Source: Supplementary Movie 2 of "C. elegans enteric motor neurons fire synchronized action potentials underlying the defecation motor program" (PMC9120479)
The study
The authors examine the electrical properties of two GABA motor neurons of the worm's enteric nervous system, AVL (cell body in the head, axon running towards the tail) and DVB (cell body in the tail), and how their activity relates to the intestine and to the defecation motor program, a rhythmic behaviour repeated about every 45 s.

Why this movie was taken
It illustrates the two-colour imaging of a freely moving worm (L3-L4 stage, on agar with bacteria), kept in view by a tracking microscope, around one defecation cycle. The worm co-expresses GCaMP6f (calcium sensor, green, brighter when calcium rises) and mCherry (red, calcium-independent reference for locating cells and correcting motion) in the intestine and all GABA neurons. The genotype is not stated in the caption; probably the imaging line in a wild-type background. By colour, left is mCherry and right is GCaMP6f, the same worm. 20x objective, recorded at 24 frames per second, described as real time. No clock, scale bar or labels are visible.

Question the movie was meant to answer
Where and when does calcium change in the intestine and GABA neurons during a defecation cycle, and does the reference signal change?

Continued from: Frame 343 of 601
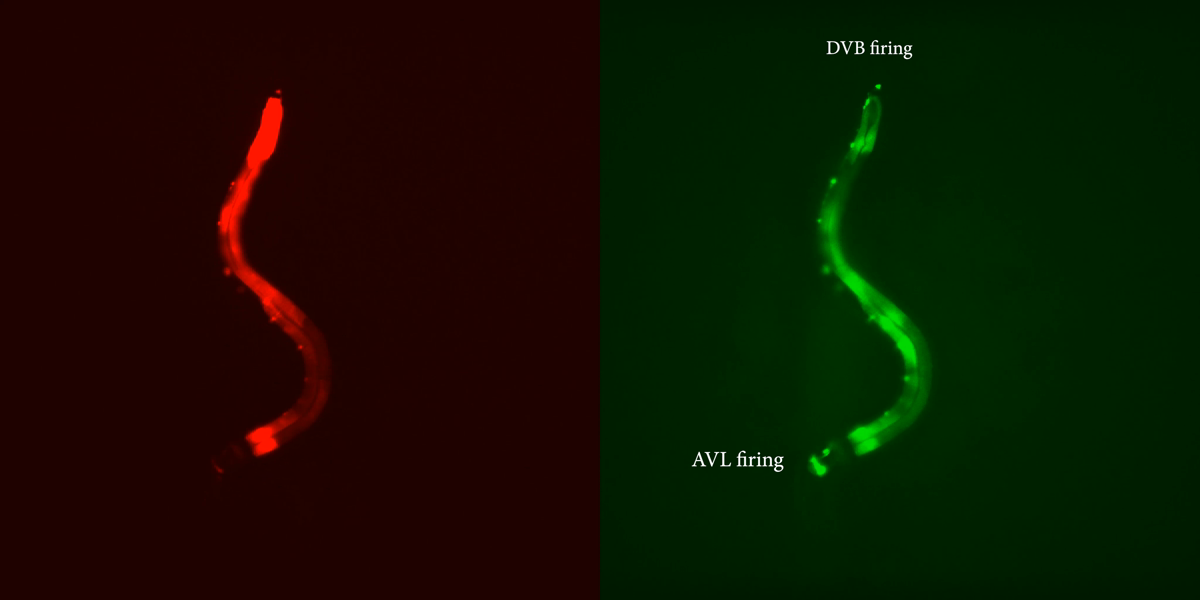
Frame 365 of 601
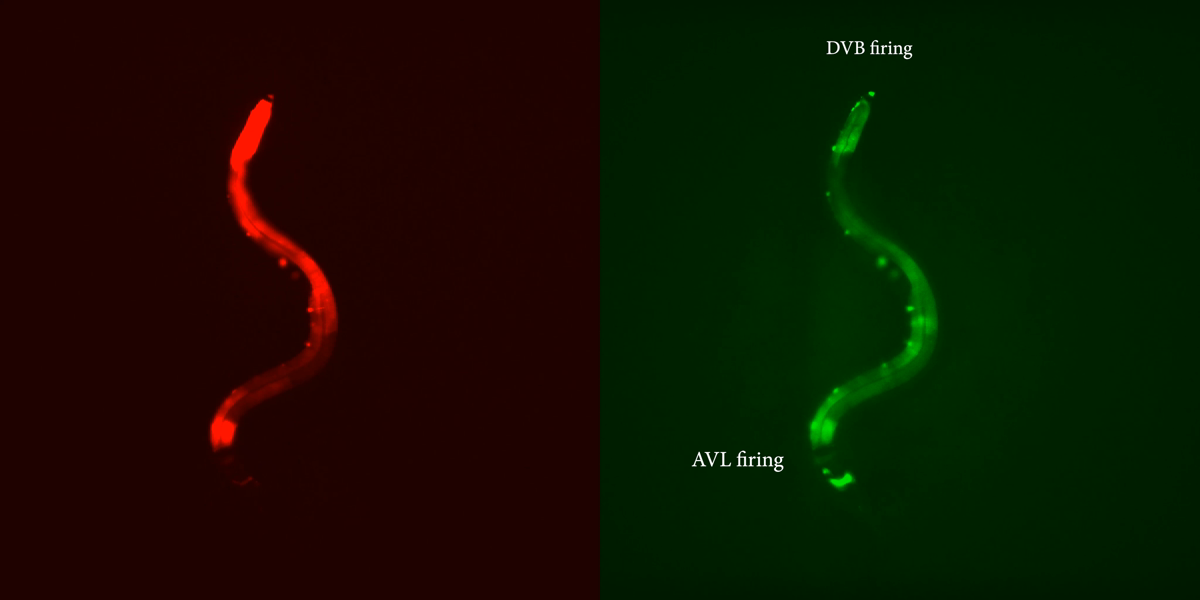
The enteric muscles probably contract at the start of this interval. The dark lumen of the terminal gut, wide open until then, closes within about 0.2 s as DVB's GCaMP spot doubles while its mCherry stays steady. A change in viewing angle could contribute and no expelled material is visible, but the timing fits expulsion driven by GABA. The front third of the gut reaches its shortest, roughly 9% below rest, about 0.2 s later and has largely relaxed by the end. In other work, expulsion also accompanies the anterior body contraction (PMC4657007).

DVB keeps a bright GCaMP spot beyond the gut, outlasting much of the gut signal. The spot behind the nerve-ring band, probably AVL, loses about a third of its brightness. This could be AVL recovering, but the head is swinging into a new bend, so rotation could also contribute.

The intestine is clearing calcium along most of the length that fired. GCaMP falls steadily in the mid-gut block, behind it and in the more forward cells, leaving a dim tube with a few brighter patches in the mid-gut, while mCherry holds steady. This is probably the end of IP3-receptor release, with pumps refilling the ER. Body bends again travel tailward as crawling resumes.

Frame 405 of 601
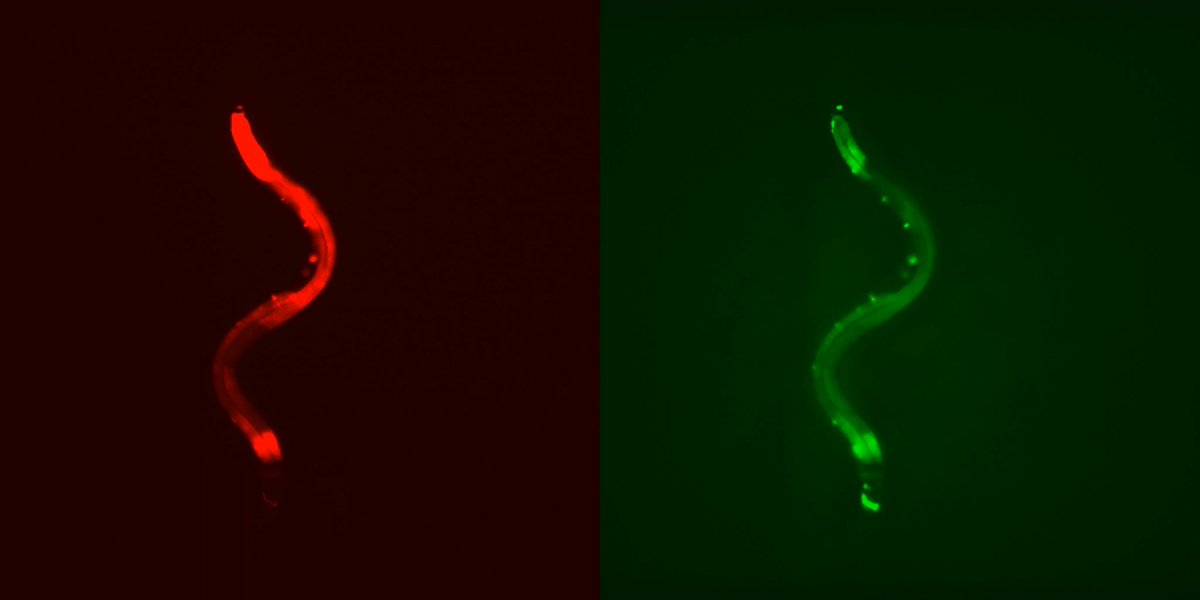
The intestine has nearly finished clearing its calcium. Over about 1.7 s the last bright mid-gut patches fade, mostly in the first half of the interval, leaving an even, dim GCaMP tube from mid-gut toward the head. mCherry keeps its steady pattern, including the sharp mid-gut step in expression, so neither focus nor bending explains the loss. The first intestinal cells stay bright in both reporters, as in the quiet gut, which suggests strong expression rather than lingering calcium.

The authors' DVB and AVL captions disappear late in the interval, but DVB still shows a compact GCaMP spot and the nerve-ring band remains bright. The probable AVL spot stays small as the head swings out of its earlier bend. Firing may have ended while calcium or GCaMP6f decays more slowly, so remaining signal need not mean ongoing spikes.

Forward crawling continues, with bends passing tailward. The rear gut keeps its length, and no distinct expulsion is visible.

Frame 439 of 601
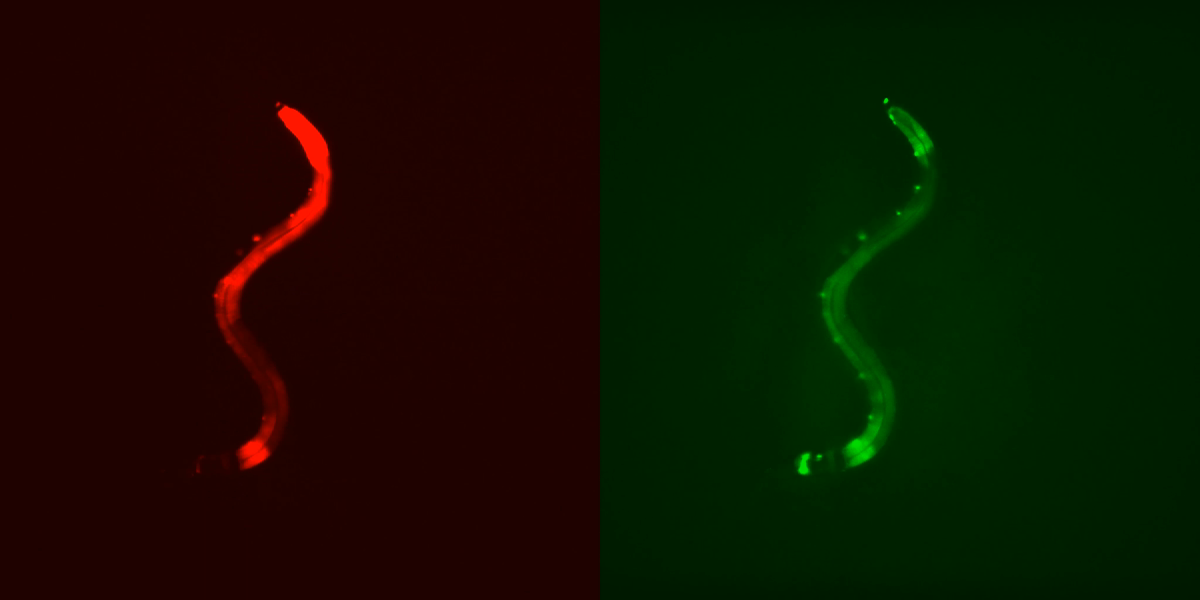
The intestine has settled back toward its quiet state and shows no second calcium rise. Over about 1.4 s the tube from mid-gut toward the head stays evenly dim in GCaMP, with at most a slight further fade. The first intestinal cells remain bright in both reporters. Pumps have probably removed most of the released calcium; how far the ER has refilled cannot be read from this cytosolic signal.

DVB keeps its compact GCaMP spot, and the nerve-ring neurons separate into a bright cluster with a smaller spot behind it, probably AVL, as the head swings sideways. mCherry spots there shift too, so rotation explains this better than renewed firing. The lingering signals may reflect slow calcium decay or strong baseline expression.

Crawling continues, with established bends passing tailward and a new one forming behind the head. The ventral cord neurons still show no clear calcium rhythm with these bends. The rear gut bends without clear shortening, so the contractions of the motor program are not repeated.

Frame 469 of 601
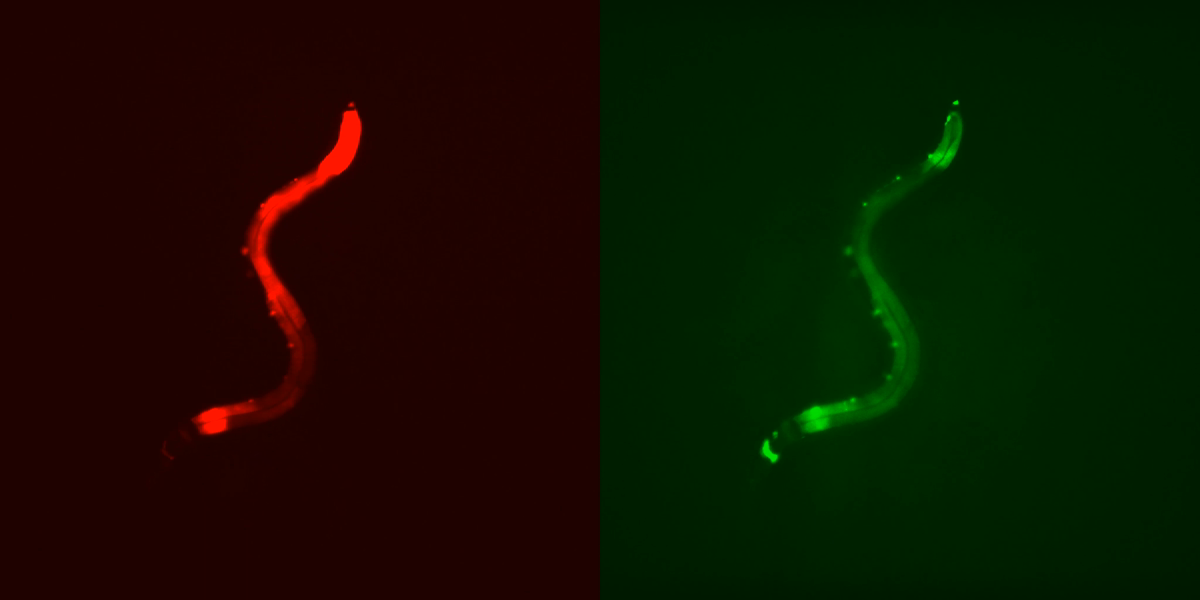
The intestine stays in its quiet phase, and the worm goes on crawling about 16 s after the gut wave was captioned. Over 1.25 s the tube from mid-gut toward the head keeps its even, low GCaMP. A slightly brighter stretch at mid-gut is matched by mCherry as the bend passes, so it reflects posture rather than calcium release. If this worm follows the roughly 45 s period known from other work, the next wave is still far off; IP3-receptor release is probably held back while the stores recover.

DVB keeps its small GCaMP spot without a new flash. The nerve-ring neurons take on a crescent shape as the head turns, and the probable AVL spot stays small, so neither neuron shows a second activation.

The body wall muscles carry the established bends farther tailward, the rearmost now reaching the brightly labelled terminal gut. That segment curves without shortening, as in locomotion rather than posterior contraction.

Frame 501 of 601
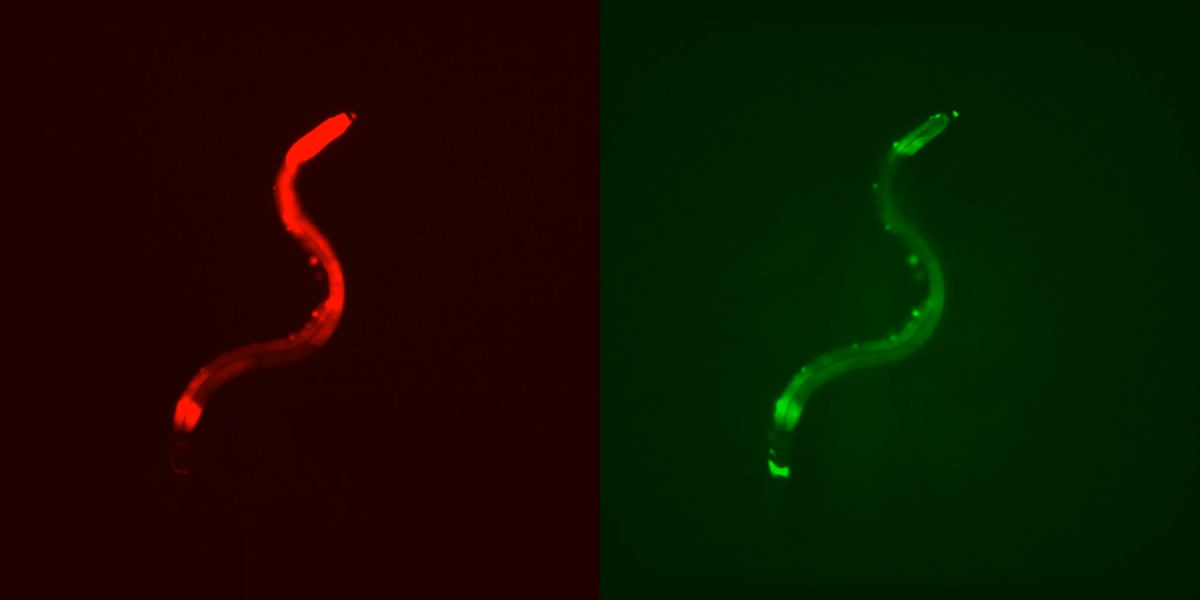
The intestine remains quiet while the body wall muscles carry another wave of bending tailward. A ventral cord spot at mid-body makes the change clear: it starts on the outer side of one bend and, about 1.3 s later, lies on the inner side of the next, so the ventral muscle there has gone from stretched to shortened. In other work, VD neurons inhibit ventral muscle mainly while dorsal muscle contracts, so such a cell should become less active here. This spot shows no clear GCaMP loss and varies similarly in mCherry, so any modulation is below what this view resolves; its identity as a VD neuron is also uncertain.

The gut tube keeps its even, low GCaMP, and the terminal segment straightens without shortening. DVB keeps its small spot. The nerve-ring crescent becomes a transverse band as the head turns, with the probable AVL spot still small behind it, so there is no sign of a second activation.

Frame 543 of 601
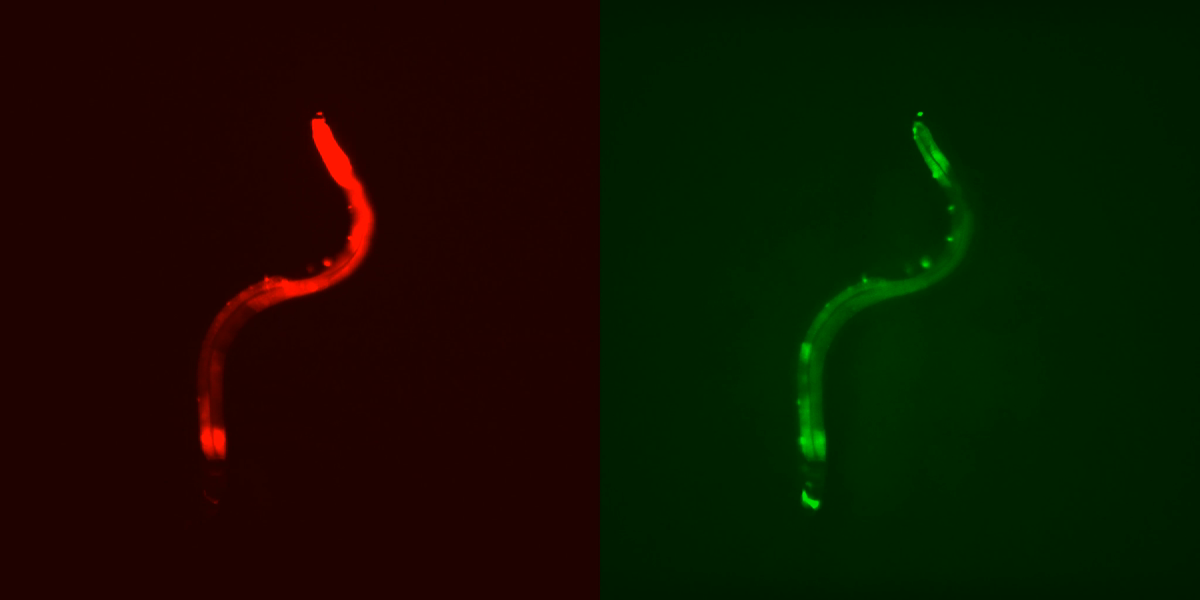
One intestinal cell has raised its calcium again on the ventral side of the gut's front half, while the rest of the gut stays quiet. From about 21.5 s a GCaMP patch roughly doubles within about half a second, between the mid-gut and the first intestinal cells, and then holds. mCherry there stays level, so focus is an unlikely cause.

The patch fills the space between the body's flank and the gut lumen and has a blunt, cell-like outline, broader than the cord spots that lie along the edge. A release in an intestinal cell, probably through IP3 receptors, therefore explains it better than a ventral cord neuron. It lies in the same part of the gut that was already raised at the start of the movie, before the first wave, so this cell may be unusually excitable. It has not yet spread. It begins about 18 s after the wave was captioned, early for a cycle of about 45 s, so whether it starts a new one is open.

The rear bend has passed into the terminal gut, which swings round without clear shortening. DVB keeps its small spot, and the nerve-ring band tilts with the head without renewed activation.

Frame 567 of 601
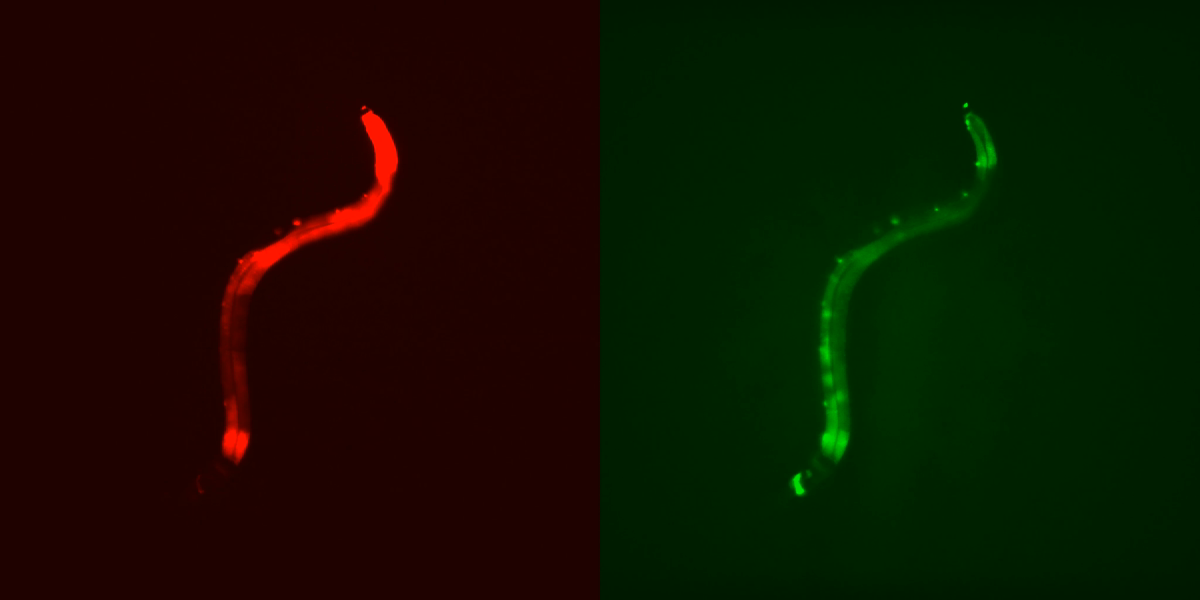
More intestinal cells on the ventral side now raise their calcium, in patches rather than as a front. Over 1 s the original patch holds its brightness at about the same distance from the first intestinal cells, while separate GCaMP patches become clear between it and those cells, and a fainter one behind it. mCherry changes much less at those places, so focus or rotation is unlikely to explain them.

The patches lie in one row between the flank and the lumen and are broader than the small cord spots along the edge, so they fit the ventral row of gut cells better than DD or VD neurons. The row of cells across the lumen stays mostly dim, apart from a weak spot near the front. The pattern resembles the patchy onset of the earlier wave, when cells in this region lit up before joining. It probably reflects IP3-receptor release that is not yet fully relayed between neighbours. The patches spread mainly headward whereas bends travel tailward, so they do not follow the bend.

DVB keeps its small spot, and the nerve-ring band mainly turns with the head. The terminal gut curves without clear shortening.

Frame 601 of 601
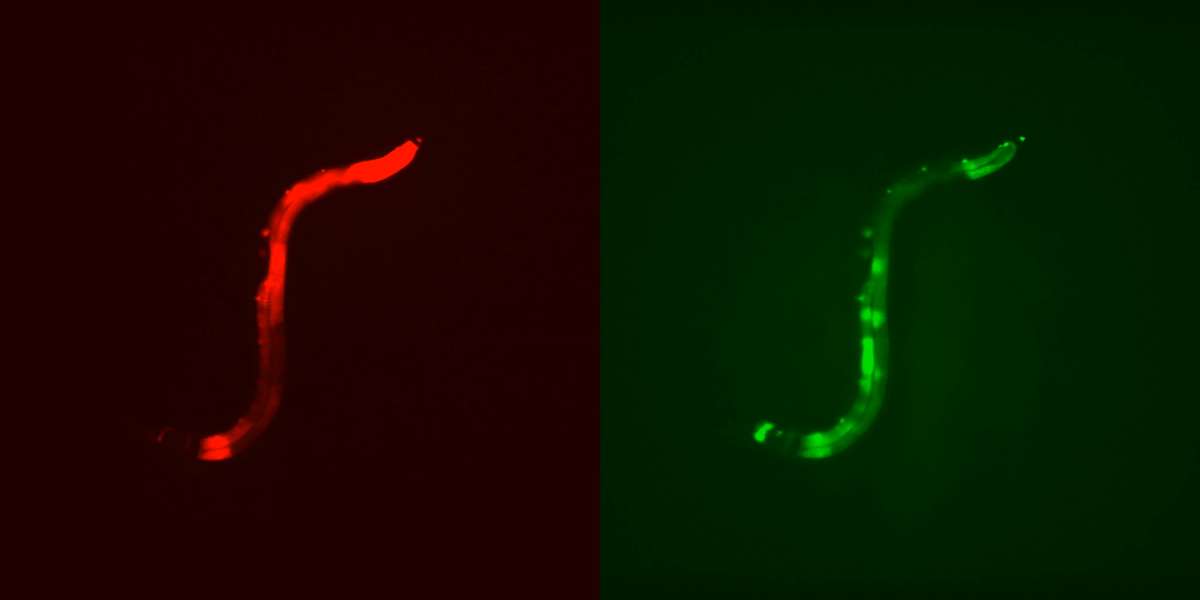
The intestine's renewed calcium rise grows and reaches the mid-gut. Over about 1.4 s one ventral GCaMP patch in the front half lengthens into a block much longer than a neuron's cell body. Broader patches then appear farther back, at the mid-gut, including a pair on either side of the lumen, so both rows of gut cells now take part. GCaMP in the block about doubles, while mCherry does not rise there or in the mid-gut patches; the rearmost one lies where mCherry is always brighter. Some of the smaller spots are still cord neurons.

IP3-receptor release in single cells, only partly relayed through gap junctions, could produce this pattern. It looks much like the patchy stage that came just before the first gut band filled in, so it may be the start of another wave. The mid-gut fires here about 21 to 22 s after it did in the first wave, early for a cycle of roughly 45 s. The movie ends before showing whether the patches merge or die away.

The rear gut stays dim. DVB keeps its small spot, the nerve-ring band mainly turns with the head, and the terminal gut swings without clear shortening, so no second motor program is evident.

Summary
The intestine acts as the pacemaker, and its calcium wave precedes both body contractions and activation of the GABA motor neurons. A patch of gut in the front half is already slightly raised at the start. From about 2.4 s (frame 57) GCaMP rises in the mid-gut and then in patches toward the head; the authors caption the wave at 3.4 s. From about 8 s it spreads backward, reaching the terminal gut by 10 s. IP3-receptor release, relayed through gap junctions, is the likely mechanism from other work.

The rear gut then shortens from about 9.8 s, is shortest at 10.7 to 11.7 s and relaxes by 13 s: the posterior body contraction, during which crawling nearly stalls. The authors caption AVL and DVB firing at 12.4 s. I see probable AVL and DVB brighten from about 13.1 s. The front gut shortens from 13.6 to 15 s, fitting the anterior body contraction, and at 14.2 s the terminal lumen closes as DVB brightens again, probably expulsion. Gut calcium falls from about 11.5 s and is mostly cleared by 17 s. From about 21.5 s patches return in intestinal cells.

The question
Largely answered. Calcium rises first in the mid and anterior intestine (frames 57 to 181), then in the posterior gut (209 to 257), then in probable AVL and DVB (captioned at 299, rising from about 315), and clears from the gut by 405. NLP-40 links gut and neurons in other work (PMC3784516). mCherry shows no matching rise during the gut wave or the neuronal rises, supporting calcium over motion or focus; small mCherry changes do occur with bending, and saturation hides any in the terminal gut. AVL's identity leans on the captions, and expulsion on the lumen closing, since muscle and expelled material are not visible. At 25 s, the movie is too short to show the cycle period, and order alone does not prove cause.

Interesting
1. The wave starts in the mid and anterior gut and runs to the tail, although other work places the start posteriorly (PMC4657007). Another recording from this study also brightens early in the anterior gut, so this may be usual in these crawling worms. Fairly sure of the pattern, unsure of its cause. Test: unsaturated ratio imaging in many worms, with kymographs along the straightened gut.

2. Gut patches return about 18 s after the first wave was captioned, beginning in the same front-half region that was raised before the first wave. They could be a failed wave or an early new cycle. Fairly sure of the calcium rise, unsure of its meaning. Test: record several cycles with gut-only GCaMP, and alter IP3-receptor or gap-junction function.

3. The neurons brighten about 10 s after the mid-gut but only 3 to 4 s after the terminal gut rises and the posterior contraction starts, close to the 3 s reported for DVB (PMC3784516). Posterior gut calcium, rather than the wave's start, may time the motor program. Moderate confidence in the timing, low in the cause. Test: trigger gut calcium optogenetically in chosen regions while imaging NLP-40 release, AVL, DVB and body length.

